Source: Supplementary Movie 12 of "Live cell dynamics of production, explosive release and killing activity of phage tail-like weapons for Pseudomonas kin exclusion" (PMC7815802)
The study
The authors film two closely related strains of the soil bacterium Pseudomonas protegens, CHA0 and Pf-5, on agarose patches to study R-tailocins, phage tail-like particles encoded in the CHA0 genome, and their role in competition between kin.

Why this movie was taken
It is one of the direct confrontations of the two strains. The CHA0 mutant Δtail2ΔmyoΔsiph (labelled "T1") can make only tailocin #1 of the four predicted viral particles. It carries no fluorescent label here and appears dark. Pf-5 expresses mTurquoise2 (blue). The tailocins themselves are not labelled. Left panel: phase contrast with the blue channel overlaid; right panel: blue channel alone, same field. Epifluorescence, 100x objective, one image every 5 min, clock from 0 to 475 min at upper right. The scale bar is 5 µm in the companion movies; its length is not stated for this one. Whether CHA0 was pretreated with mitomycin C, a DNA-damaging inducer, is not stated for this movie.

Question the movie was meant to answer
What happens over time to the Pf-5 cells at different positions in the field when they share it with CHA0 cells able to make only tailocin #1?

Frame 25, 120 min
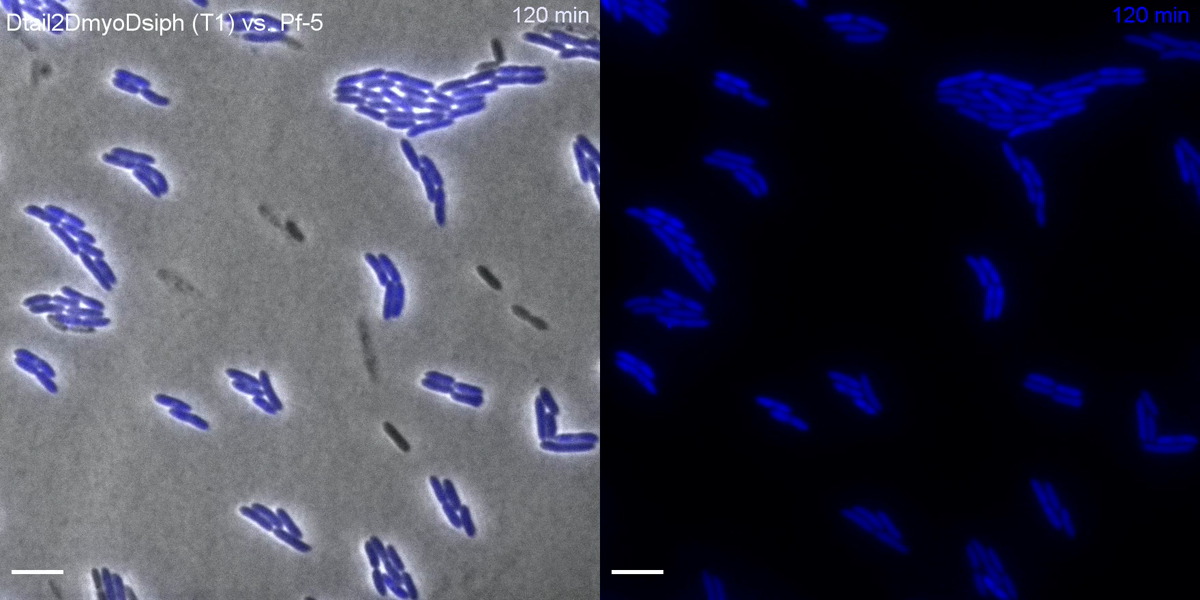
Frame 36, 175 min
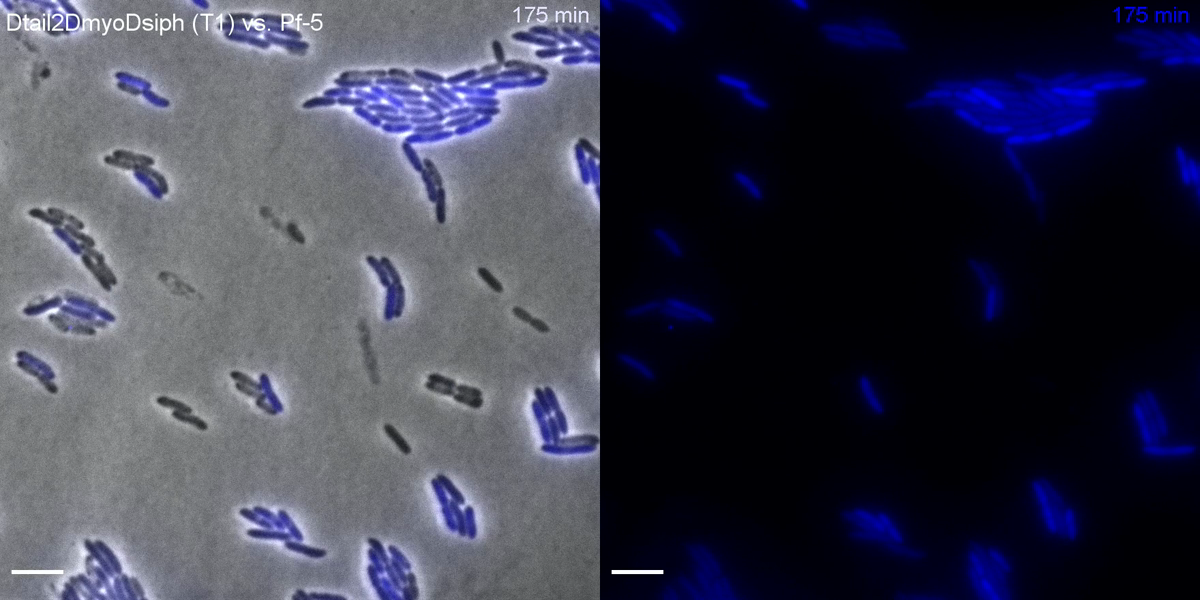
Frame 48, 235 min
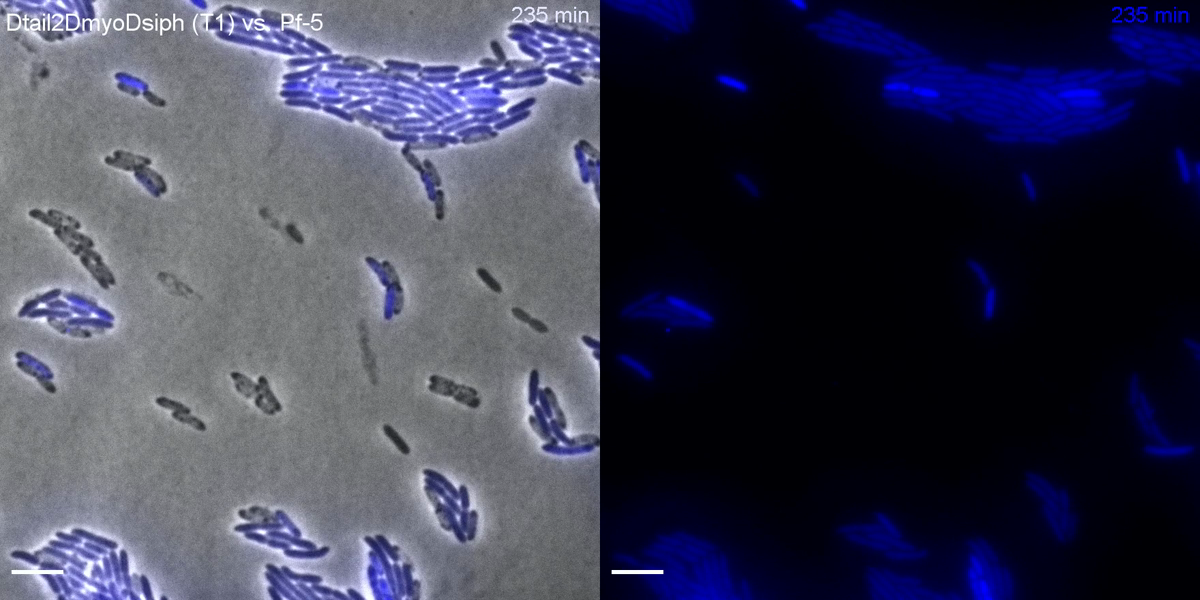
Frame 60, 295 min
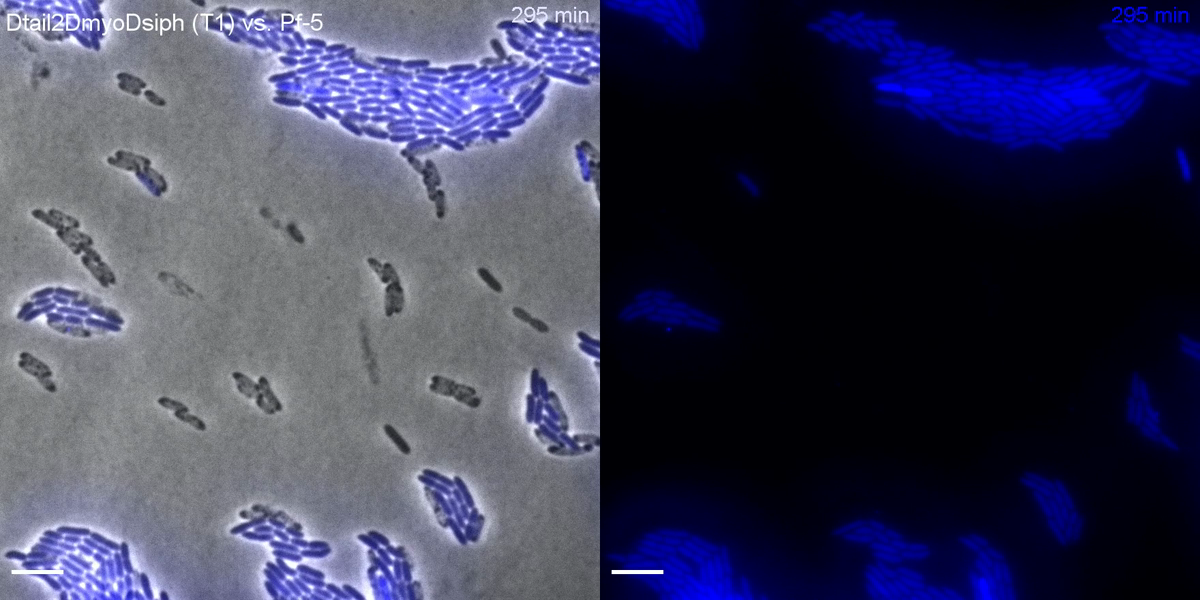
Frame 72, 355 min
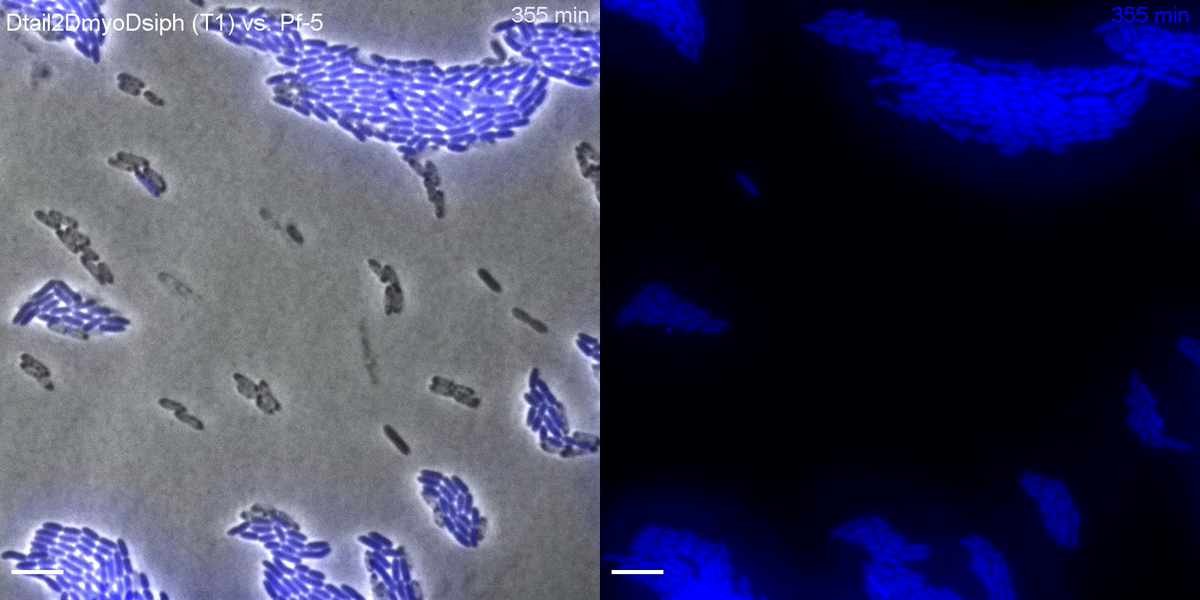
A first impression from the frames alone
Growth arrest with retained or excess mTurquoise2 comes long before envelope failure, by up to about 3 h in the right-edge cell. Seen: Pf-5 cells are evenly bright until about 105 min. From about 120-145 min, just after the CHA0 bursts, some become clearly brighter than their neighbours and stop enlarging. Many later empty within one or a few 5-min steps. The right-edge cell stands out through about 320 min and is faint at 325 min, and the two left-tip cells of the upper colony persist to about 295 min and are gone by 310 min. Established: R-tailocins are thought to depolarise and kill quickly, while a stable fluorescent protein is diluted only by growth. Inference: the hit stops growth early and undiluted marker accumulates, while the rupture that releases protein is a separate, variable and much later step. Loss of marker would then be a poor clock for the time of killing, and brightness would be an early sign of a lethal hit. The alternative is slow-growing cells that are hit late.

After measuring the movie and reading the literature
Tailocin-exposed bacteria stop growing long before emptying
In a film of bacteria exposed to a rival's phage-tail-like particles, 31 of 37 tracked cells that lost their fluorescent marker had already stopped growing for half an hour or more, and a few had stopped for over two hours, so loss of the marker is a late sign of death.

The paper counts a Pf-5 cell as killed when it becomes an empty ghost. In Movie 12 that is a late event. Eleven of 11 fitted microcolonies grow at 0.72-0.86 per hour and then slow sharply at 77-113 min, while emptying begins around 120 min and runs past 320 min. Among 37 emptying events that could be tracked, 31 cells had not grown for the last 30 min, 13 for at least 90 min and 5 for at least 120 min; 6 did not meet the test. The clearest cell doubles nearly to 58 px by 120 min, never lengthens again, and empties only after 285 min.

Brightness is less general than the first reader wrote. Only 11 of 37 emptying cells exceeded 1.5 times the frame median beforehand; 12 were ordinary. Where cells did brighten they had stopped growing, and in one measured cell total signal rose although the cell shrank. Brightness is therefore a sign in some cells, not a reliable marker of a hit.

Other movies support the order in part. Movie 10 has a rod of constant length that stays bright until about 320 min. In Movie 7 none of 3 events showed a 30 min arrest, although doomed cells were brighter than the two survivors. No Pf-5 track empties without tailocin #1, 0 of 148. But growth slowdowns are common in Movie 11, 44 of 100 tracks, so arrest alone is not specific there; Movie 8 has 0 of 48.

The cause is not seen. Eight of 11 breaks precede the first obvious in-field burst at 100 min. Fading CHA0 cells in the left colony or bursts outside the field could be the source, and distances do not decide. Depolarisation was not imaged, and a different cause of arrest is not excluded.

The source paper holds an independent clue. Purified native tailocin #1 lowers Pf-5 colony counts about 1000-fold within 15 min (Supplementary Fig. 2c), and Supplementary Fig. 4b draws the persistent Movie 10 cell as live at 260 min. The passages read do not join these facts. Rapid death without immediate lysis is expected for R-tailocins (abstract). What is added is the single-cell gap of 0.5 to about 2.5 h, meaning that blue cells scored as live may already be doomed. A membrane-potential dye with purified tailocin would test it.

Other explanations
1. Arrest from something else (lysate products, carried-over mitomycin C, crowding), with a later tailocin hit: about 18%. For: breaks precede obvious bursts; 44 of 100 tracks slow in Movie 11. Against: 0 of 148 tracks empty without tailocin #1; 0 of 48 arrest in Movie 8; survivors in Movie 12 resume growth; CHA0 was washed.
2. Several hits needed: first stops growth, later ones empty the cell: about 15%; not separable here. Fast loss of colony counts shows that the first event can already be lethal.
3. Slow or tolerant cells hit late: about 6%; 11 of 11 microcolonies grew at 0.72-0.86/h before the break.
4. Display, focus or scattered light as the whole effect: under 5% for growth stop; more important for brightness in dense colonies.
5. Shrinkage (10-20% in length) adds to brightness but cannot give 2x alone.

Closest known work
PMC7815802 (opened; nearest): fast loss of Pf-5 colony counts and filmed lysis. What is left as new: per-cell order and length of the gap between growth stop and emptying, and marker gain in a subset.
PMC9213528 (opened, passages): Pf-5 lipopolysaccharide and tailocin #1 sensitivity; no arrest or marker timing in passages shown.
PMC12694933 (abstract only, not opened): R-pyocins kill by depolarisation; death without immediate lysis is expected in kind.
PMC8092213 (abstract only, not opened): survival of P. syringae after tailocin; a population result.
Two searches only, so absence from print is not established.

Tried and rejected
First segmentation outlined only cell tips, replaced. Unsplit tracks gave false negative growth at divisions, split in a check. Phase darkness for CHA0 burst timing missed bursts visible by eye; not used. The looser 65 loss events are replaced by the 37 stricter ones. Movie 10 brightness ratios (5-14x) are inflated by empty cells in the median. Distance fits do not single out a source.

